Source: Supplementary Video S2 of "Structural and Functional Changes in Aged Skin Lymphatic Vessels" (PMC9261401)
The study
The authors compare the structure and function of skin lymphatic vessels in young (2-3 months) and aged (18-22 months) C57BL/6J mice, using staining, flow cytometry, cell migration tests and live imaging.

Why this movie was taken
It shows the hindlimb of an aged mouse; a companion movie shows a young one. Indocyanine green (ICG), a near-infrared fluorescent dye taken up by lymphatic vessels, was injected into the skin of the first web space of the dorsal hindlimb. The mouse moved freely for 30 min, then was re-anaesthetised with isoflurane and filmed. Single greyscale panel: brighter means more ICG signal. The thin bright lines are collecting lymphatic vessels. Images were taken every 8 s for 30 min; the file has 91 frames, and which part of the recording they cover is not stated. No clock or scale bar.

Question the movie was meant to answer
Does the ICG signal in the collecting vessels and surrounding skin change over time, and if so where, how often and how strongly?

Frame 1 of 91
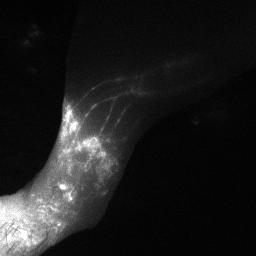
The skin lymphatics of this mouse hindlimb are draining dye from the dorsal foot toward the body. In skin generally, blind-ended lymphatic capillaries take up interstitial fluid and protein through loose, flap-like endothelial junctions. ICG travels with them, largely bound to albumin. Precollectors pass the lymph to collecting vessels, whose muscle cells contract rhythmically while one-way valves divide the vessel into pumping segments (lymphangions). The recording asks whether this pump sends pulses of dye up the leg, and whether dye spreads or clears in the skin; isoflurane is known to dampen such pumping, and 8 s sampling could miss fast beats.

At this point, after free movement, transport has already carried ICG well beyond the foot. The foot skin still holds a large depot, bright to near saturation, while several thin collectors run up the lower leg and partly converge, probably toward the popliteal node. Their signal is faint and beaded, which fits unevenly filled lymphangions. Around the ankle, ICG forms a patchy mesh with intense foci, suggesting dye in dermal capillaries or precollectors, or leaked into tissue; backflow through incompetent valves is possible. One frame cannot separate these, nor show whether any vessel is contracting.

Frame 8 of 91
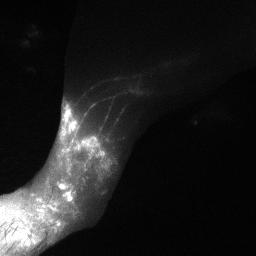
ICG is being redistributed within the distal lymphatic network, with no clear pulse travelling up the leg. Between the ankle and the foot depot, the lower of two neighbouring intense foci brightens and widens stepwise over about 56 s, while the upper one stays bright. Some short, winding channels beside the depot also stand out more. This gradual gain suggests slow filling of a precollector or capillary segment, fed by the depot's dye; one pumping lymphangion would be expected to fill and empty rhythmically. Dye leaking into tissue, or a slight shift of the leg changing focus and depth, could contribute.

The lower-leg collectors stay visible but have begun to lose signal: the bright bead at the start of the lower long collector and those in the short parallel vessels fall by roughly a tenth to a fifth relative to the skin beside them. Their beads become less distinct because they lose dye, which probably means delivery from the foot no longer matches what leaves up the leg. Without a repeated rise and fall, contraction cannot be scored, and the beading alone was weak evidence for lymphangions. The ankle mesh keeps its pattern, so its dye is not clearing on this timescale.

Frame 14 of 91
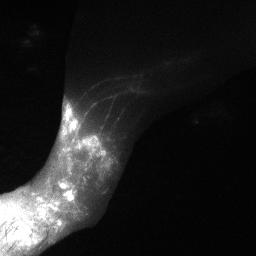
The distal lymphatic network keeps gaining ICG while the collectors lose it, with no propagating pulse. Over about 48 s, the lower focus between ankle and foot becomes larger and more uniformly bright. A thin, beaded channel running from it toward the heel, barely visible before, stands out along with a fine mesh at its far end. The focus therefore probably belongs to a connected lymphatic plexus being filled, rather than being an isolated pool of leaked dye, although leakage could still widen it. The direction of flow in this channel is unresolved: it could feed the focus or receive reflux from it. The saturated skin around the depot nearly doubles in area, fitting continued spread of dye.

The bead at the start of the lower long collector and those in the short parallel vessels dim by roughly a further tenth to a quarter, and the upper collector loses a little too. The skin between the vessels keeps its brightness, so this is probably loss of dye from the vessels, with less entering from the foot, more than an effect of focus. The leg shifts slightly at the same time, which could add a little. The loss is one-way so far, which is not what a contraction cycle would show.

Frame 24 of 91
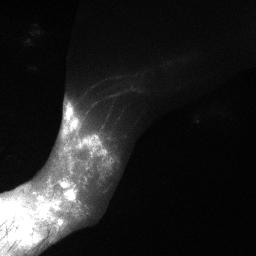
ICG keeps accumulating in the foot skin next to the depot, while the collectors empty further and unevenly. Over about 80 s, if consecutive frames are 8 s apart, the depot's saturated region advances toward the ankle, and the short winding channels and spots beside it merge into one bright area. The saturated core of the lower focus grows by roughly 40%. The advance is progressive and local, which fits dye spreading through interstitium and neighbouring capillaries faster than the collectors remove it. Leakage from filled vessels could contribute, as could the foot's slight tilt.

The channel toward the heel no longer stands out as a line and blends into a brighter, fine mesh. This weakens the earlier reading of a discrete connecting vessel; a capillary plexus or dye in the surrounding tissue fits as well.

The bright bead where the lower long collector leaves the ankle fades by nearly half, mostly late in the interval. The next segment up the leg dips, then brightens to about its earlier level before its branch point; dye may have moved on from the bead, though no packet can be followed between them. The heel-side one of the two bright short vessels also dims along its whole length late in the interval, while the upper collector changes little. This vessel-by-vessel loss fits separate emptying or reduced supply better than common defocus. No brightening moves along a vessel in clear sequence, so contraction remains unproven; weak pumping under isoflurane is possible, as are beats missed by the sampling.

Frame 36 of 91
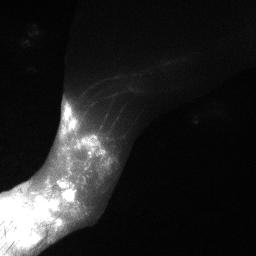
ICG is still building up in the foot skin, while one collector in the lower leg loses dye relative to its neighbours. Over about 96 s, the depot's saturated area spreads along the foot toward the heel and ankle, engulfing more of the skin between the hair shadows. Supply by spread through interstitium and capillaries therefore probably still exceeds removal.

Between the foci and the ankle, small loops and beaded winding channels now stand out from the haze. A looped pattern favours dye inside a dermal lymphatic capillary plexus over purely diffuse leakage, although sharper focus may contribute.

The lower of the two long collectors, bright up to its branch point at first, fades by mid-interval and stays faint, while the upper one and the short parallel vessels above the ankle remain visible. Common defocus explains this selective loss poorly; the segment may have emptied or received less dye, though local depth could differ. Without refilling, it is not a contraction cycle.

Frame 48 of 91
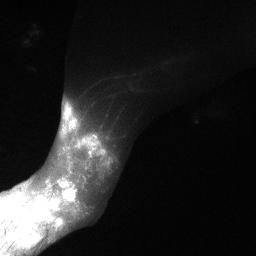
The foot skin keeps gaining ICG, while the collectors stay depleted and one short vessel begins to stand out for its repeated brightening. Over about 96 s, the depot's saturated area fills more of the gaps beside it, and the two intense foci, previously separated by a dim gap, now nearly touch. This steady local gain fits dye entering the skin around the depot faster than lymph removes it. The small loops toward the ankle blur into a finer, hazier texture, so the plexus reading stays plausible but unproven; leakage or softer focus could each mask the loops. The ankle mesh shows no clearing.

The lower long collector shows only brief, weak returns and keeps less than half of its starting signal, so its emptying has lasted. The beads in the upper collector and the short vessels stay at fixed places, which fits dye held in particular segments or beside valves, or local depth, more than packets moving through. The heel-side short vessel brightens and fades along its whole visible length twice, about 32 s apart, while its neighbour does not follow. Filling and emptying of that one vessel, perhaps by weak contraction, is possible. No wave can be seen travelling along it, and beats faster than the sampling would appear falsely slow.

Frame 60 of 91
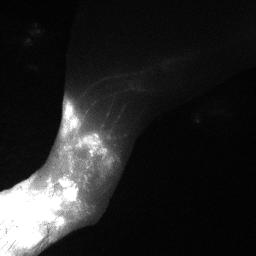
ICG continues to load the foot skin, while the long collectors stay faint and one short vessel keeps brightening and fading. Over about 96 s, the depot's saturated area takes in most of the remaining gaps and hair shadows, and the two intense foci join along their facing edges. This gradual, one-way growth fits continued spread through interstitium and superficial lymphatics, with removal lagging. The skin between foot and ankle also becomes slightly hazier, which could be leaked dye or light scattered from the brighter depot. The ankle mesh keeps its pattern and shows no clearing.

Small loops beside the foci hold their positions for most of the interval, so their blurring in the previous note was probably partly focus. Fixed loops favour dye in a lymphatic plexus, although leakage could surround it.

The upper collector's segment farthest up the leg flickers only within noise. The heel-side short vessel again brightens as a unit, twice within the interval and about 32 s apart, with its neighbour out of step. That independence makes leg movement or focus an unlikely cause and supports local filling and emptying, although direction of flow and true contraction rate remain unresolved at this sampling.

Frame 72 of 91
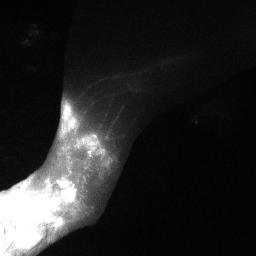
The distal lymphatics still hold and slowly gain ICG, but loading of the foot skin now looks slower and less uniform. Over about 96 s, the two intense foci fuse more fully into an arc around a small dim patch, and the bright skin linking them to the depot fills in a little. Toward the heel, by contrast, the depot gains no clear ground: dim gaps and hair shadows beside the small heel-side focus remain or look wider. Supply and removal may be approaching balance there, although the leg's slight shift could change which skin is in view, and saturation hides any change inside the depot.

The beaded line from the foci toward the ankle and the small loops beside it keep their positions, supporting dye held in a lymphatic plexus. The ankle mesh does not clear.

The lower long collector stays near its low level, about a third or less of its starting signal, with no real refilling. The heel-side short vessel above the ankle brightens along its length twice, about 48 s apart, and is bright again at the end, while its neighbour does not follow. This repeated change fits local filling and emptying, probably of one or a few lymphangions; no front is seen moving upward, so propulsion and contraction rate remain unresolved.

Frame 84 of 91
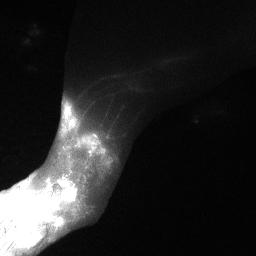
The foot skin is still gaining ICG, and dye is now building up where the plexus meets the two fused foci. Over about 96 s, the depot loses more of its internal hair shadows and brightens along the dorsal foot margin, while the fine mesh toward the heel becomes slightly brighter. This weakens my previous suggestion that supply and removal were nearing balance on the heel side; that pause may have come from the leg's shift.

Just ankleward of the foci, a cluster of beads grows more distinct and nearly saturates by the end. Its local gain fits filling of short capillary or precollector segments, though leakage or sharper focus could add to it. The small loops blur into finer texture, and the ankle mesh does not clear.

The lower long collector stays low and does not recover. The heel-side short vessel is bright along its length near the start, nearly fades out by mid-interval, then is bright again about 80 s after the first peak, while the vessel beside it shows no matching rise and fall. Focus or movement should affect both, so this is probably filling and emptying of that vessel. It is not shown to move dye up the leg, and its spacing is too irregular to give a contraction rate.

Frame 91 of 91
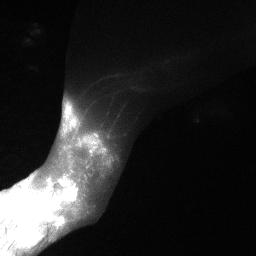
The system changes little over this last 56 s: ICG stays loaded in the foot skin and distal lymphatics, with no measurable clearance and no pulse travelling up the leg. The fused foci look slightly broader where they meet the bead cluster on the ankle side, which would fit continued slow filling, but the gain is close to frame-to-frame variation. The heel-side mesh softens in texture but keeps its brightness, so its dye is retained. The ankle mesh keeps its fixed bright patches. The long collectors stay faint, and the upper collector's far segment varies only within noise.

Across the movie, two slow responses therefore run in opposite directions. Dye accumulates around the depot, where supply probably exceeds removal, while the main collectors lose signal: the lower long collector ends with about a quarter of what it had at the start, the short vessel joining it with about two fifths, and the upper one with about three quarters. A probable reading is that dye loaded during free movement drained away and was poorly replaced under anaesthesia. Only the heel-side short vessel brightens and fades repeatedly by itself, which may be weak local contraction. Plexus filling and leakage both remain possible in the skin, undersampling prevents a true pumping rate, and this movie alone cannot attribute the changes to age.

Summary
Skin lymphatic capillaries take up fluid, protein and ICG, and collecting vessels normally move this lymph onward by muscle contraction and one-way valves. Times assume consecutive frames are 8 s apart (about 12 min in total). At the start, ICG already filled several beaded collectors, a patchy ankle mesh and two separate foci between ankle and foot. By about 1.7 min the lower focus had enlarged and the foot depot had spread, while the collectors were already dimming. By about 4 min the lower long collector had lost much of its dye, and it did not refill. By about 6 min the depot's saturated area covered much of the adjacent skin and the foci nearly touched; by about 9.5 min they had fused around a dim patch. Growth then slowed. Saturated foot skin grew roughly 13-fold overall, and the ankle mesh kept its pattern and brightened modestly. Supply to the foot skin therefore probably exceeded removal, while the collectors received less dye than they lost. Filling of a plexus and leakage cannot be separated.

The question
The movie answers this partly. In the skin, frames 1, 14, 48, 72 and 91 show strong, slow, essentially one-way gain around the depot and foci, with a small rise at the ankle; saturation prevents measuring its full strength. In the collectors, signal falls, mostly between frames 1 and 36: to about a quarter in the lower long collector, two fifths in the short vessel joining it, three fifths in the heel-side short vessel and three quarters in the upper collector. Skin beside them changes little, so a general loss of focus or illumination is unlikely. Superimposed on this, the heel-side short vessel brightens and fades as a unit at irregular intervals of about 4 to 10 frames, by about a fifth of its signal, independently of its neighbour. No change travels along a vessel, and sparse sampling can make fast beats look slow, so contraction frequency and amplitude cannot be scored. In the companion young mouse, collectors also dim early, but every measured segment varies by about 20 to 30% from frame to frame. With one mouse per movie, this suggests but does not establish an age effect.

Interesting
First, the foot skin brightens while the collectors dim (frames 1 to 36). Dye loaded during free movement may drain away and be poorly replaced once movement stops under anaesthesia; dye may also be leaking or held in the skin. Isoflurane appears to inhibit lymphatic contraction in mice, although in rats its effects differ with sex and with the measure used [PMC13568506]. I am confident of the opposite trends, but not of their cause: concentrated ICG is self-quenched and brightens on dilution or albumin binding [PMC10495419], which could exaggerate skin gain. Unsaturated imaging, node measurements and passive leg movement during filming would test this.

Second, the foci start apart from the depot and enlarge where they are before joining it (frames 1, 14, 48 and 72). They could be dilated precollectors, backflow through incompetent valves or leak sites; reviews report that aged lymphatic vessels are more permeable [PMC6738433]. Local growth is clear; its mechanism is uncertain. LYVE1, podoplanin and valve staining of the same skin, with a large tracer, could distinguish them.

Third, one short vessel keeps filling and fading after its neighbours have settled (for example frames 67, 73, 78 and 83). Weak phasic contraction of that vessel is my leading guess, with moderate confidence, because the vessel beside it stays out of step; intermittent inflow from the ankle mesh is an alternative. Imaging at several frames per second, with a drug that blocks lymphatic muscle, would separate them.

